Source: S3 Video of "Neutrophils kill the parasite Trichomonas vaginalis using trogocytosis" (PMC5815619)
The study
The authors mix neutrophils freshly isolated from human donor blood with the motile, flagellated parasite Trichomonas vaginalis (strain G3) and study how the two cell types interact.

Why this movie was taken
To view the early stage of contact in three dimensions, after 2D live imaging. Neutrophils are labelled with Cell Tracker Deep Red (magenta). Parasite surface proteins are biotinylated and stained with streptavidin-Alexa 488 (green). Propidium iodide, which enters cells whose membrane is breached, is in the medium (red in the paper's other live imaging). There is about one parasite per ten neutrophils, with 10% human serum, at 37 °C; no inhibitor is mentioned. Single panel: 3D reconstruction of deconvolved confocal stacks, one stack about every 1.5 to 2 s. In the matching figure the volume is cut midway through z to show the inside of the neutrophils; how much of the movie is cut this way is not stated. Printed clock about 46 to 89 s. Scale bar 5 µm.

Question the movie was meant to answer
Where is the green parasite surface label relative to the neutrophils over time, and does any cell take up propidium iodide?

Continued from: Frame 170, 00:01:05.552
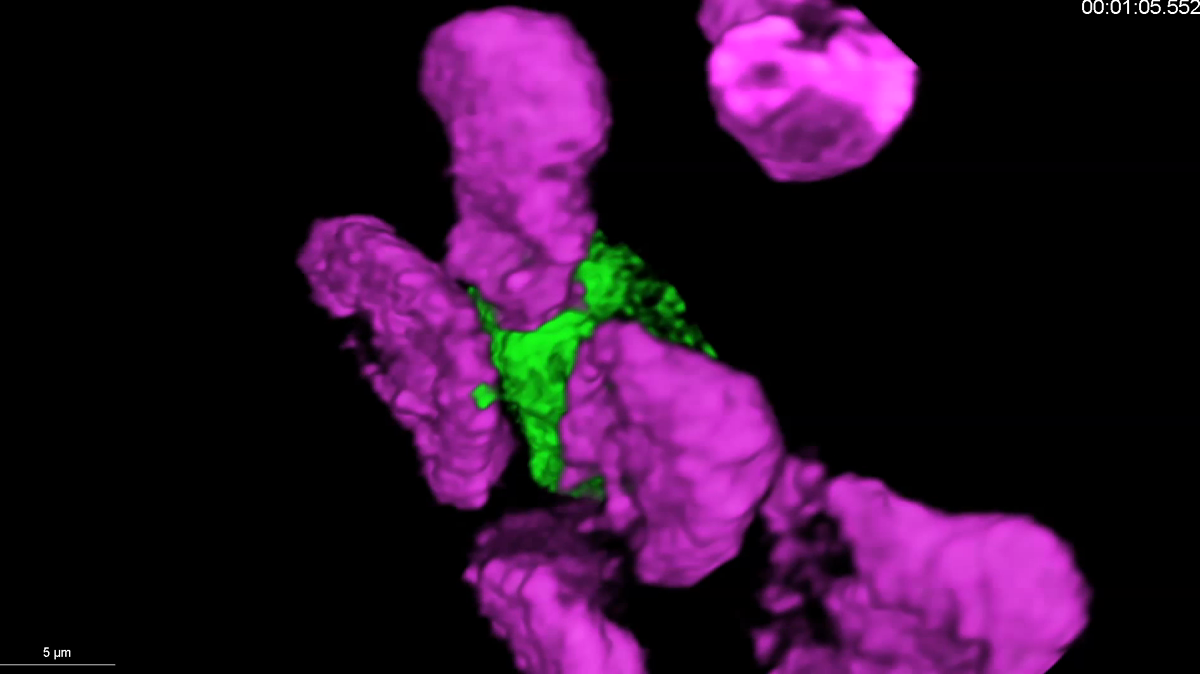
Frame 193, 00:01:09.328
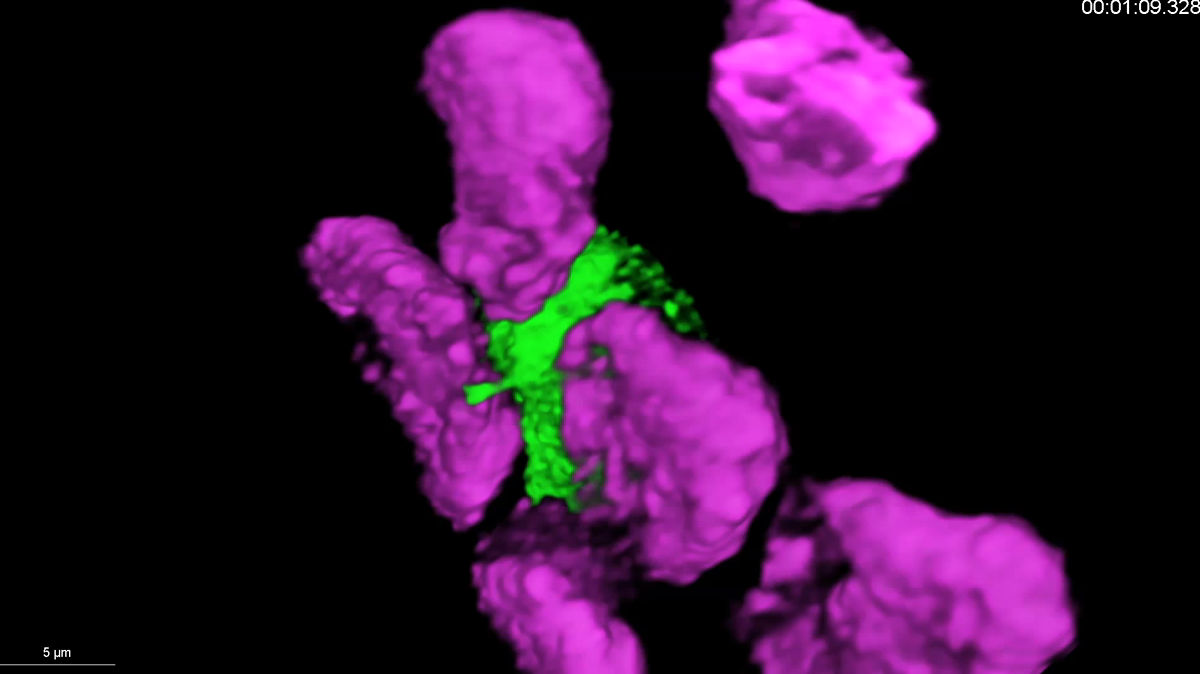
The far-flank neutrophil is drawing out a tongue of parasite membrane that is still attached. A dim thread linked the labelled bead to the parasite about 2 s ago; the bead now ends a continuous, well-labelled stalk roughly 2 µm long running from the parasite body onto this cell. The tether was therefore thin rather than cut. A held, stretched tether is what trogocytosis should produce before scission, with adhesion gripping and actin pulling, though a parasite-made projection could look similar.

Between the columnar and cupping neutrophils, the parasite surface has smoothed into a narrow, bent band, consistent with squeezing from both sides. The side spur has shortened again, so it was a transient fold. Pits have opened in the cupping cell's front, exposing dim label, which may be parasite surface behind it rather than cargo. The neutrophil that touched the cupping cell has separated by about 1 µm, while the unattached one stays about 4 µm from the cluster. No propidium iodide is evident.

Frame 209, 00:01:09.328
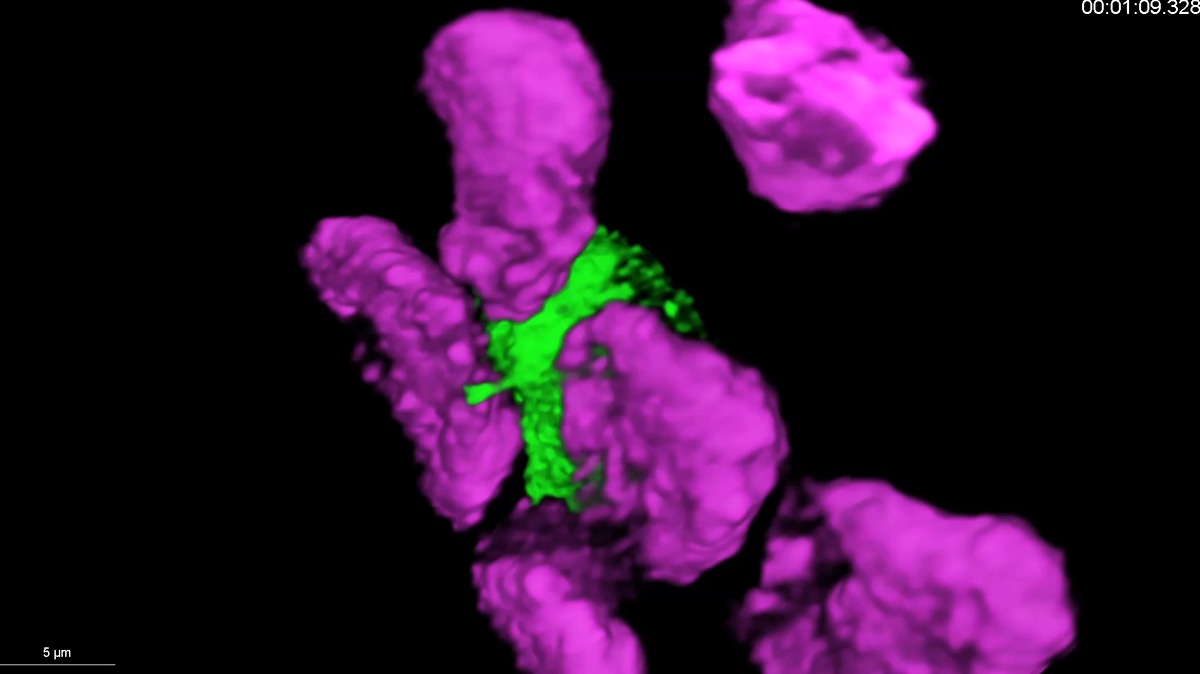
The cells show no new behaviour, because the printed clock stays at 1:09.328 and this is the same time point held on screen. The unchanged stalk therefore does not show that the far-flank neutrophil has stopped pulling or that the tether resists scission.

The held view does limit the trogocytosis reading. The stalk's flared end lies exposed on the neutrophil, with no cell material clearly closed over it, so I can claim contact and probably traction, but not enclosure. A flagellum or the projecting tip of the parasite's axostyle, its internal microtubule rod, could also make a labelled stalk, although its earlier bead-like form fits pulled membrane better. In the cupping neutrophil, the lower dim label runs into the parasite's end beneath finger-like folds, which favours attached surface over cargo; the upper pit remains ambiguous. No propidium iodide is evident.

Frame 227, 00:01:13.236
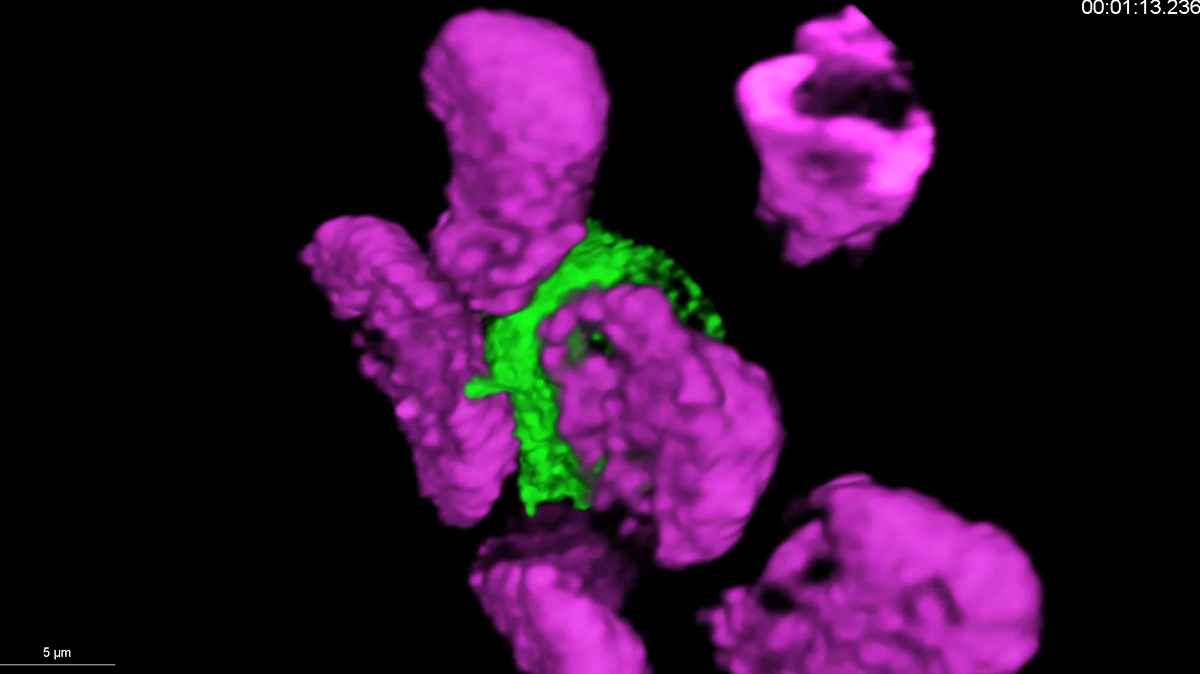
The parasite is being bent around the cupping neutrophil while the far-flank neutrophil keeps hold of its stalk. The band of labelled surface has changed over about 4 s from an angular fork into a smoother arch hugging the cupping cell's rounded, knobbly front, which fits a neutrophil pushing in while the columnar cell's lip presses from the other side.

The stalk has thickened and shortened slightly, from about 2.3 to 2.0 µm between its tip and the parasite's flank, and its flared end has become blunt, yet that end stays at almost the same place on the far-flank neutrophil. The parasite's flank has moved toward it, so the contact is probably adhesive and the tether has slackened a little rather than been bitten off.

In the cupping cell, the upper pit still shows dim label. Lacy parasite surface extends behind this cell, so a view through to the parasite remains likelier than cargo. The unattached neighbour extends ragged projections toward the cluster as a deep cavity opens at its opposite end, perhaps early polarisation. No propidium iodide is evident.

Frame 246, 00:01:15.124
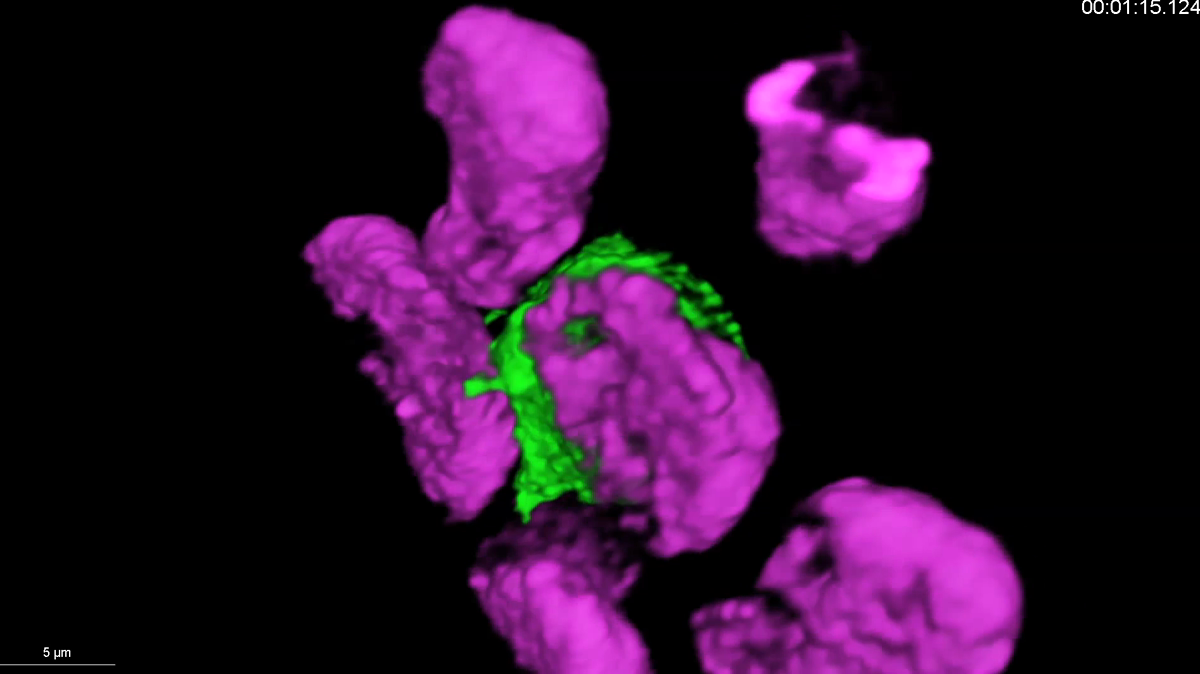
The cupping neutrophil is spreading over more of the parasite. In about 2 s its knobbly front has advanced toward the columnar cell, thinning the exposed band between them to a narrow strip. Labelled parasite surface now follows its shoulder as a longer, thin rim. Much of what I called bending may therefore be a parasite lying behind this neutrophil, with only its margin visible as the cell's probably actin-driven front covers its face. The smaller pit still shows label, which fits a window onto that hidden surface better than cargo.

The far-flank neutrophil keeps its contact with the stalk, whose end has flared again at the same spot while its neck remains joined to the parasite. That supports an adhesive tether, not a completed bite.

The unattached neutrophil has lost its ragged projections, weakening my suggestion of polarisation toward the cluster. Its cavity has widened, perhaps because the reconstruction cuts it. No propidium iodide is evident.

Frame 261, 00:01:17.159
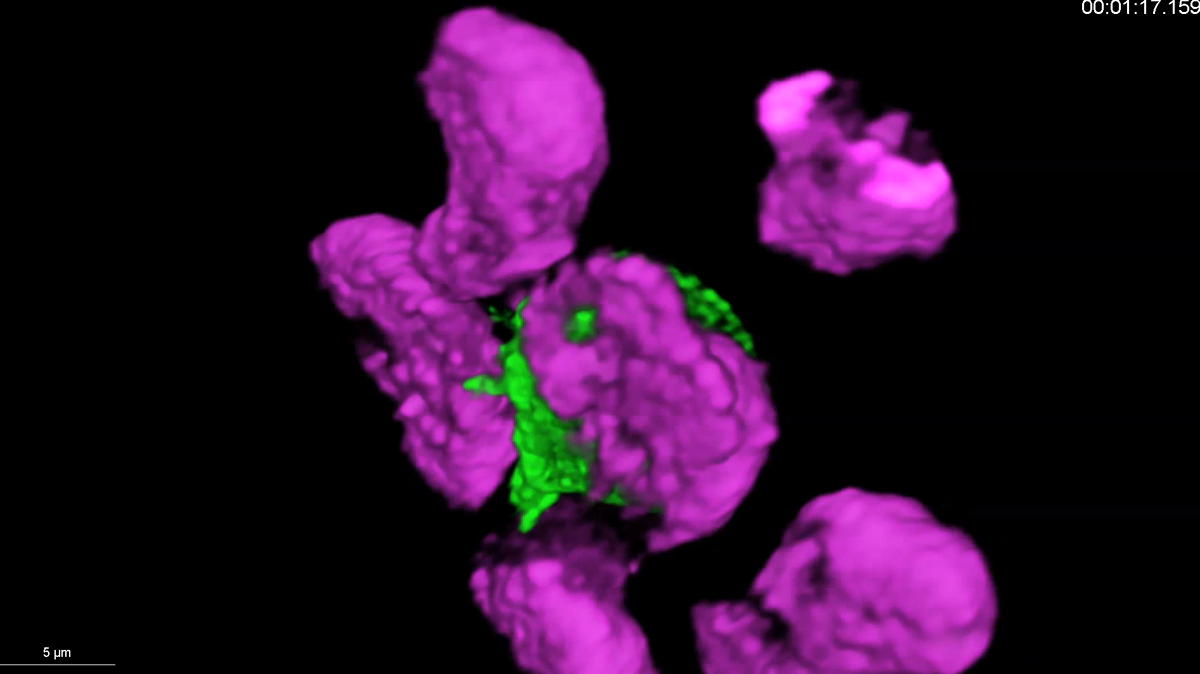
The cupping neutrophil has covered the parasite's margin facing the columnar cell. In about 2 s the narrow labelled strip between them has gone from view, and the cupping cell's knobbly edge now almost meets the columnar cell's tip. Label persists along the outer shoulder, in the pit and at the lower end, where a little more has emerged under the cupping cell. The simplest reading is one parasite body still lying behind a spreading, probably actin-driven front. The parasite could equally have tilted or sunk away from view, and loss of that strip does not show that it was bitten off.

The pit's label is now a brighter, compact spot about 1.5 µm across. That could be parasite surface pushed into a narrowing window, or an early bite, but no enclosing membrane can be confirmed.

The far-flank cell's stalk has tapered to a point at the same contact yet stays joined to the parasite, so the tether holds. A faint seam of neutrophil signal now crosses it midway, perhaps the cell's membrane beginning to fold over it. No propidium iodide is evident.

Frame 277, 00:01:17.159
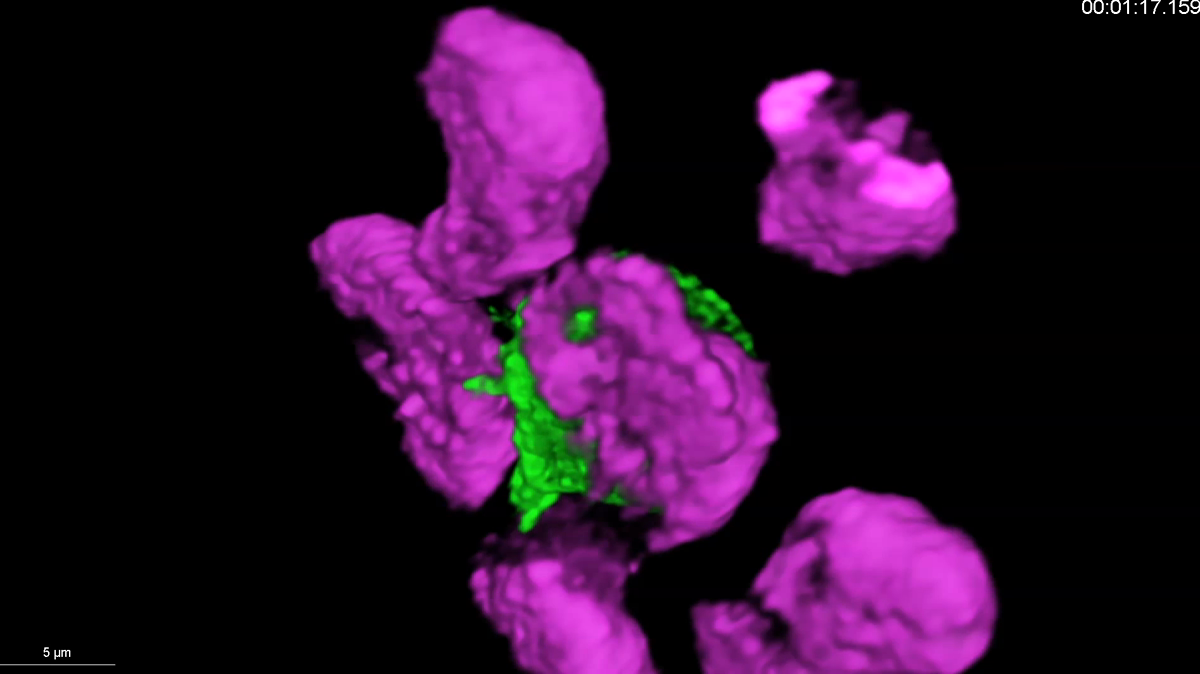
The cells show no new behaviour, because the printed clock stays at 1:17.159 and this is the same time point held on screen. The unchanged contacts do not show that the cupping neutrophil has stopped spreading or that the parasite is immobilised.

The held view does help with what lies behind the cupping cell. The label on its outer shoulder and on its opposite side sits about 10 µm apart, roughly the size of the parasite seen at the start, so one largely covered body fits better than pieces pulled apart. The spot in the pit falls within that span, so it may still be attached parasite surface, even though neutrophil material surrounds it in this view. The parasite's lower end tapers to a point close to another neutrophil. That could be a new contact or just its axostyle-bearing tip, since no grip is visible. No propidium iodide is evident.

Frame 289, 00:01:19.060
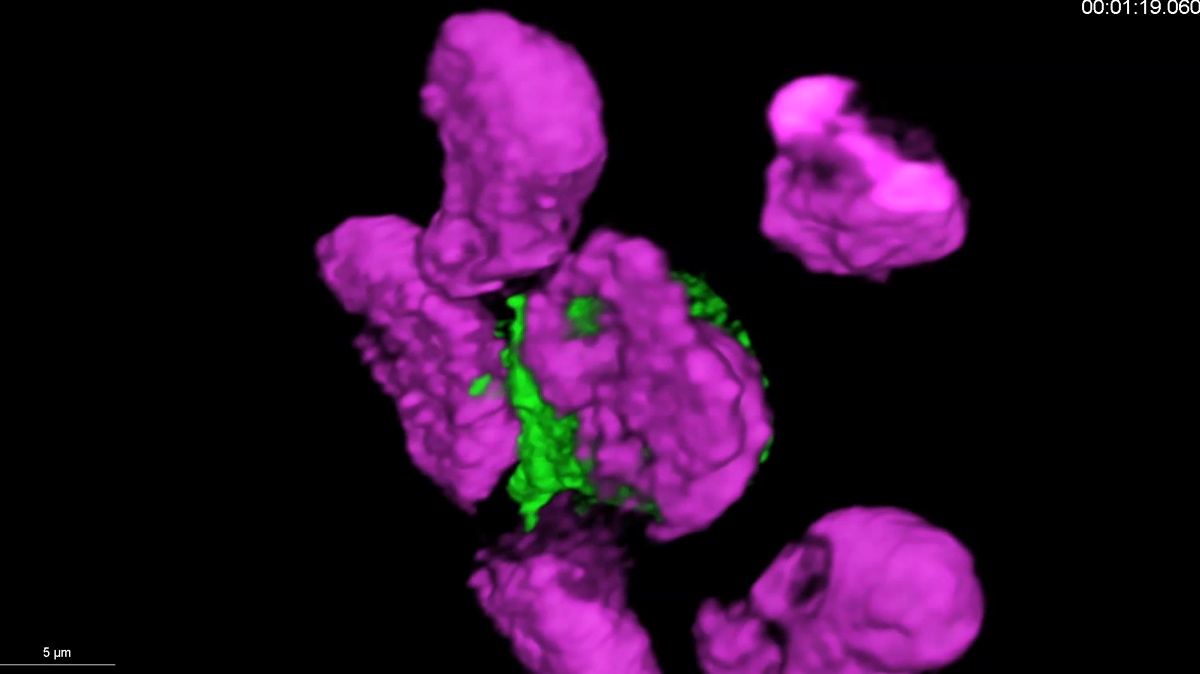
The far-flank neutrophil is covering the neck of the parasite's stalk. In about 2 s the exposed neck has gone, leaving an oval bead of parasite surface about 1 µm long at the old contact, with neutrophil material across the gap of under 1 µm to the parasite. Label still shows faintly through that material from bead to parasite, so the neck is more likely roofed by a thin layer of the cell than cut. The bead stayed with the neutrophil while the parasite's flank straightened, as expected if adhesion holds the tip while actin-driven membrane closes around the tether. In trogocytosis scission would follow that step, but it is not shown here.

The cupping neutrophil pushes a blunt lobe up beside the columnar cell and covers more of the shoulder. Beads of label now peek out along its outer edge, supporting a large parasite body behind it. The spot in its pit has dimmed and blurred, perhaps sinking deeper or being covered, which still does not prove uptake. No propidium iodide is evident.

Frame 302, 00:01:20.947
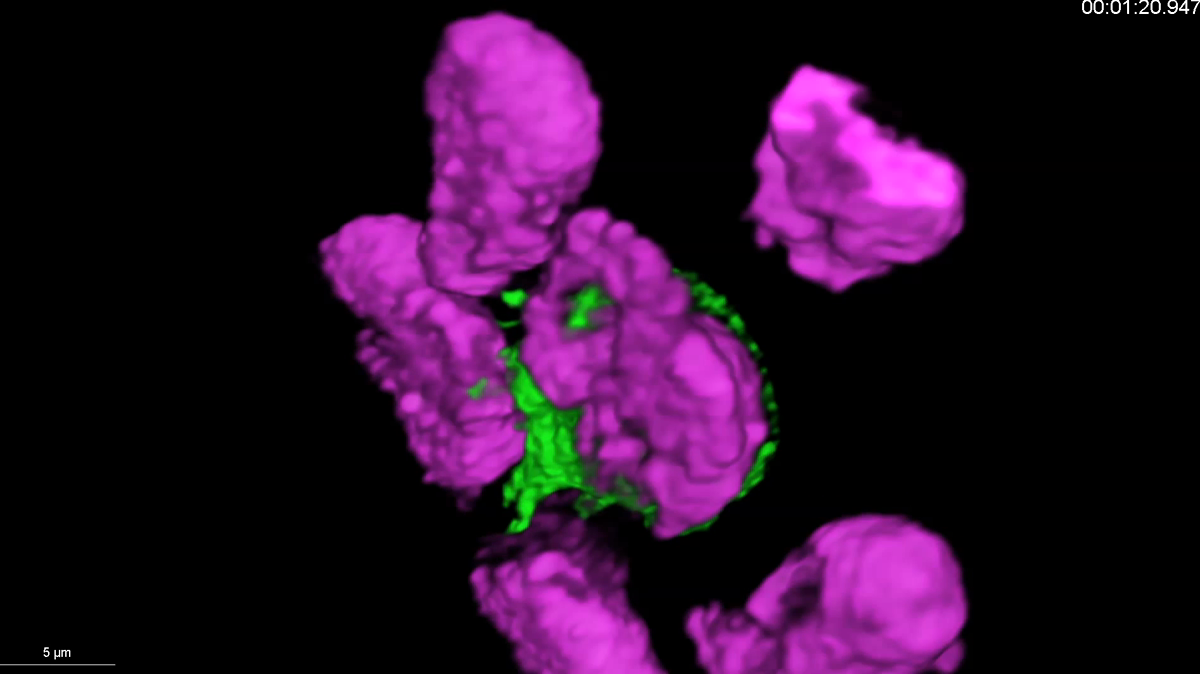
The far-flank neutrophil keeps closing over its piece of parasite: the bead has shrunk to a dim, irregular speck within the cell's outline. Label still shows faintly through the neutrophil material between speck and parasite, so a covered neck may persist and a finished bite is not established. Membrane closing over cargo from its base outward would give this sequence, as would a neutrophil fold sliding across an intact tether.

A second piece may be separating where the columnar and cupping neutrophils meet. The labelled strand that ran there 2 s ago has given way to a small nub and a fine curved thread, with roughly 1.5 to 2 µm of mostly empty space between the nub and the remaining parasite band. Pulling could have snapped the strand or thinned it beyond detection, or it may now pass behind the cupping cell.

The cupping neutrophil now has a beaded rim of label along nearly its whole outer edge, strengthening the view of one large parasite behind it. Its pit label has brightened and lengthened, weakening my suggestion that it was sinking. No propidium iodide is evident.

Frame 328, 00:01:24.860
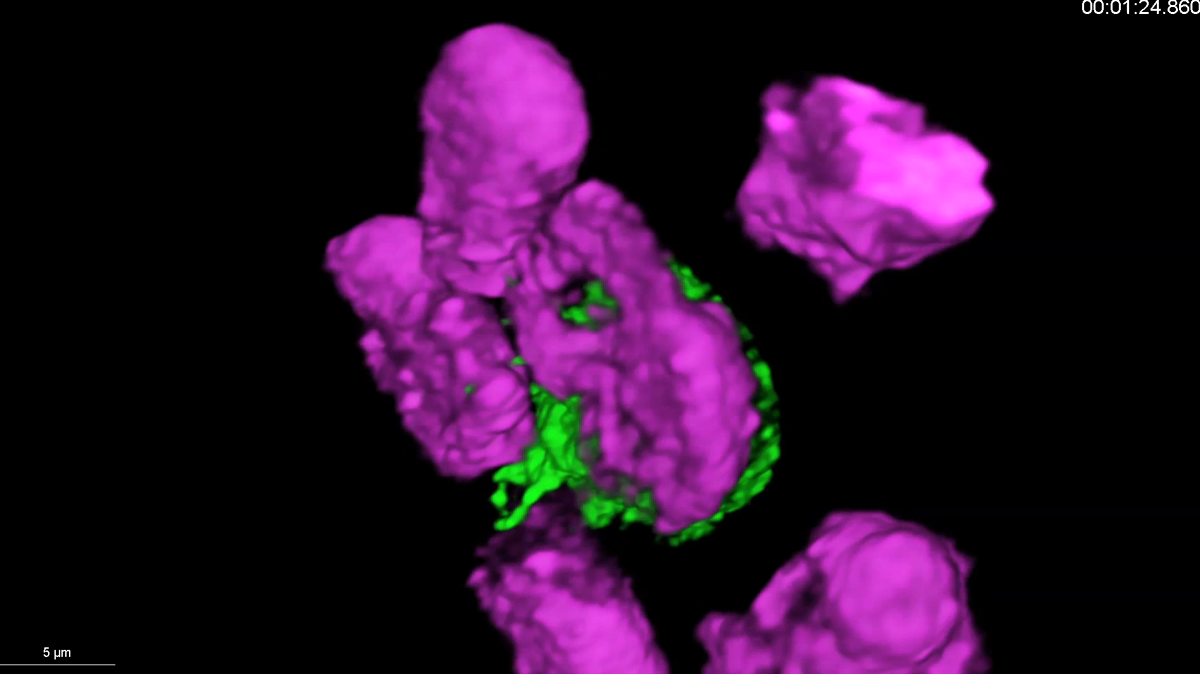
The far-flank neutrophil has almost buried its piece of parasite. The labelled speck barely shows at first and then reappears as a small dot within about 0.5 µm of its old place, while a smooth lobe of the cell swells across the line between it and the parasite. Label no longer shows through the neutrophil along the whole of that line. This fits trogocytosis, with membrane closing over the cargo, but the thicker lobe would equally hide an intact neck, so severing is not shown.

Where the columnar and cupping cells meet, the nub lasted about 2 s, then nearly vanished as the cupping neutrophil's lobe closed against the columnar tip. Coverage explains this as well as a bite, so I cannot count a second piece.

The parasite's exposed band has shortened as the neutrophils close in, while its lower end splays into short strands, perhaps stretched membrane or flagella. Thicker label along the cupping cell's outer edge still fits a large body behind it. The pit has opened wider around its label, arguing against sealed cargo there. No propidium iodide is evident.

